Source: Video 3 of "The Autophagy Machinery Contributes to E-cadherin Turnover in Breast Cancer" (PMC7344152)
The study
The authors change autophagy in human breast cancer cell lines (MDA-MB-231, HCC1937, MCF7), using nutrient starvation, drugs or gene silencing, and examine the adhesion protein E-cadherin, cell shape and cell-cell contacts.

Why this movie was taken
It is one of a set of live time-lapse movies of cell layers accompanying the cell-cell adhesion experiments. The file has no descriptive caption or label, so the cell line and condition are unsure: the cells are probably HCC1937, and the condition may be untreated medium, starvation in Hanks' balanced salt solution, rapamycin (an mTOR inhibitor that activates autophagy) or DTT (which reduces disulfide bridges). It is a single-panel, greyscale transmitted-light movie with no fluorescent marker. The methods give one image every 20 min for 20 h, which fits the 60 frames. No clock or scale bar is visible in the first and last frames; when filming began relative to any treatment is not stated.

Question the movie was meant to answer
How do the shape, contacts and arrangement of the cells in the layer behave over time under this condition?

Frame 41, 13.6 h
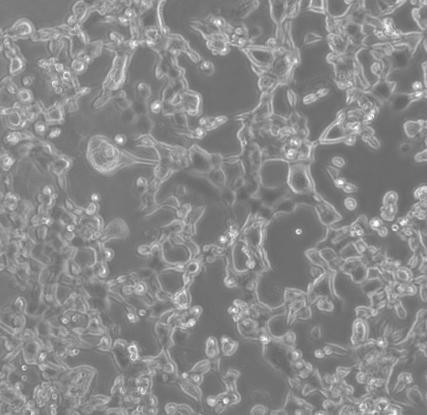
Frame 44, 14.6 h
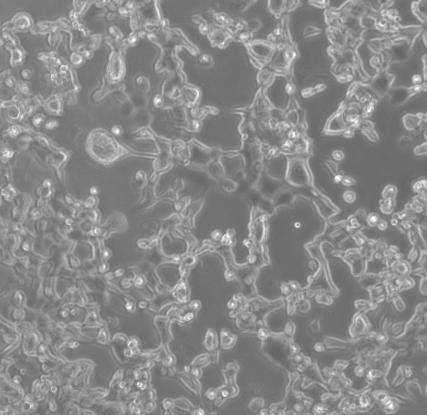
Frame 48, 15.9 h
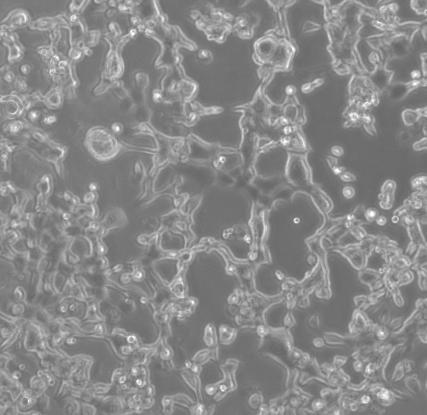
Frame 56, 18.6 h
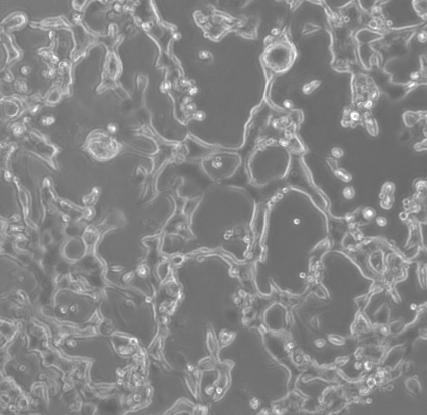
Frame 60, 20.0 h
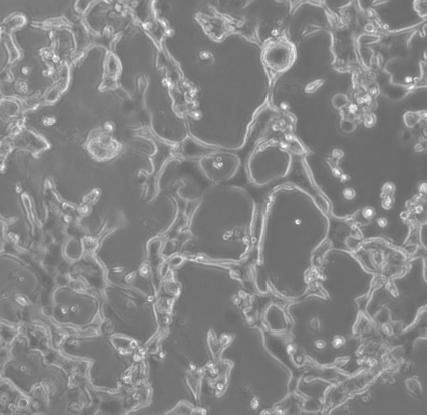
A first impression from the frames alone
A tethered cell knot closes into a smooth, thick-walled ring on a thin stalk. Seen: around 13.6-14.6 h thick-walled cells surround a dark, angular space above the patch. By 15.9-16.9 h this has become a compact hexagon-like ring, and from 18.6 to 20.0 h it is nearly circular with a dark, smooth interior, held below by a thinning strand. Elsewhere openings enlarge, so a cell-bounded space that compacts and stays closed goes against the trend. Inference: an actomyosin ring shared across surviving junctions may have worked like a purse string, or the group may have rounded into a hollow, acinus-like cluster. Either would mean these cells keep strong mutual adhesion late in a failing layer. A single swollen or vacuolated cell is also possible.

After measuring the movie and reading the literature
One cell knot rounds into a dark-centred ring
As a breast cancer cell layer tears into strands, one knot pulls itself into a smooth ring on a thinning stalk, and its dark middle forms when an older shrinking gap merges with a darkening area beside it; whether the middle is hollow cannot be told.

The tests that would settle this cannot be run: there is no nuclear or membrane label, z-stack, medium dye, inhibitor or repeat of the condition. Cell number, hollowness, adhesion and cause are therefore untested, and everything below concerns one ring in one movie.

The layer begins as a packed sheet with some large flat cells and ends as strands around gaps. The shape change in the knot is real. From frame 40 to 60 its projected footprint falls about 31%, and its stalk thins from 10.5 to 7 px after frame 49. Jitter, repeated frames or a focus jump do not explain it. Against a simple story, rim radius does not keep falling and silhouette circularity does not clearly rise, because stalk and debris stay attached.

The described route needs correction. The angular space is an old gap, with a candidate precursor by frames 5-7. It shrinks from 149 px to about 60 px by frames 46-50. A striated area lies beside it; the partition fades and is nearly gone at frame 52, leaving one dark area that darkens further. The final centre is larger than the gap's remnant and displaced, which weakens the purse-string idea. Shrinking is not unique: of two other openings tracked, one shrank and one grew.

The best-supported reading, about even odds, is a multicellular fragment that retracted and rounded. Several outlines are visible beforehand, and the rim spans about three ordinary cell areas. One other tethered body rounds in this movie, and two pieces round in Video_2, one turning granular; none was seen by eye in Video_1. The merging itself was seen in 0 of 2 other movies, and a template search was not specific enough to prove absence.

One new measurement went against my earlier argument. The comparison ball has a centre 35-44 grey levels above the gap, while the ring's is only 5-7 above, so a solid body need not look dark in the middle. That raises a lumen or vacuole, but the older gap and open holes are equally dark, so sealing is not shown. A giant cell also remains possible.

The paper reports monolayer disruption. Its fixed images hold uncommented ring-like E-cadherin profiles, but neither the text read nor the supplementary pages viewed describe this event. The nearest opened paper describes actomyosin-dependent rounding of single cells losing substrate adhesion. What remains is one example, of a known kind, in a tearing layer.

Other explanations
1. Hollow, acinus-like cluster with a sealed lumen, about 22%. For: dark centre unlike the bright-centred ball; two dark areas merge. Against: the older gap and some open holes are also at or below gap level, so darkness does not show sealing; striations remain inside to frame 54.
2. One giant cell, perhaps with a large vacuole, about 20%. For: large flat area nearby at frame 1; the body at ~(100,145) seems to come from a flat area and rounds on a tether. Against: several outlines and a long-lived gap at frames 36-48; the flat area could not be followed into the ring; the comparison ball is bright-centred.
3. Purse-string closure of an open hole, about 5%. For: the angular space more than halves. Against: the final dark area is larger than the remnant, displaced to the right, and follows loss of a partition.
4. Focus or display artefact, about 3%. Against: gradual change, no sharpness jump.

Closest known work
Nearest: PMC10165398 (opened): partial loss of substrate adhesion triggers ROCK-dependent actomyosin remodelling and rounding, leaving retraction fibres. Same: rounding with tethers during detachment. Differs: HeLa single cells, enzymatic detachment. What is left as new: one example in a tearing breast cancer layer in which two dark areas become one inside the rounding body.
PMC8358442 (opened): ovarian cancer clusters in suspension become smooth-contoured with a lumen. Differs: suspension, longer times, confocal.
PMC10511042 (opened): DLD-1-derived epithelial masses round up in suspension. Differs: no tearing layer.
PMC6361217 (opened): aggregation and compaction of mammary lines, driven by E-cadherin, actin and microtubules. Differs: starts from single cells.
PMC11908352 (opened, a check, preprint): spheroid spreading, the reverse direction.
PMC10690596 (not opened; search abstract): fluid-filled domes in confluent layers; different geometry.

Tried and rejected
My earlier argument that a dark centre is what any thick rounded body gives: withdrawn, because the one comparison ball is bright-centred. Darkness as proof of lumen: rejected, because open holes reach minima of -5.0 to +0.3, the older gap -8.3 and the ring -9.0 relative to the gap. Ring-template count across movies: not specific. Silhouette circularity as proof of rounding: no clear rise. One-object tracking of the interior over frames 36-60: two dark areas precede one. Following the frame-1 flat area into the knot: borders lost around frames 8-13. Repeated-frame, jitter and focus-jump explanations: checked and not supported. Naming the condition: not possible from the material.

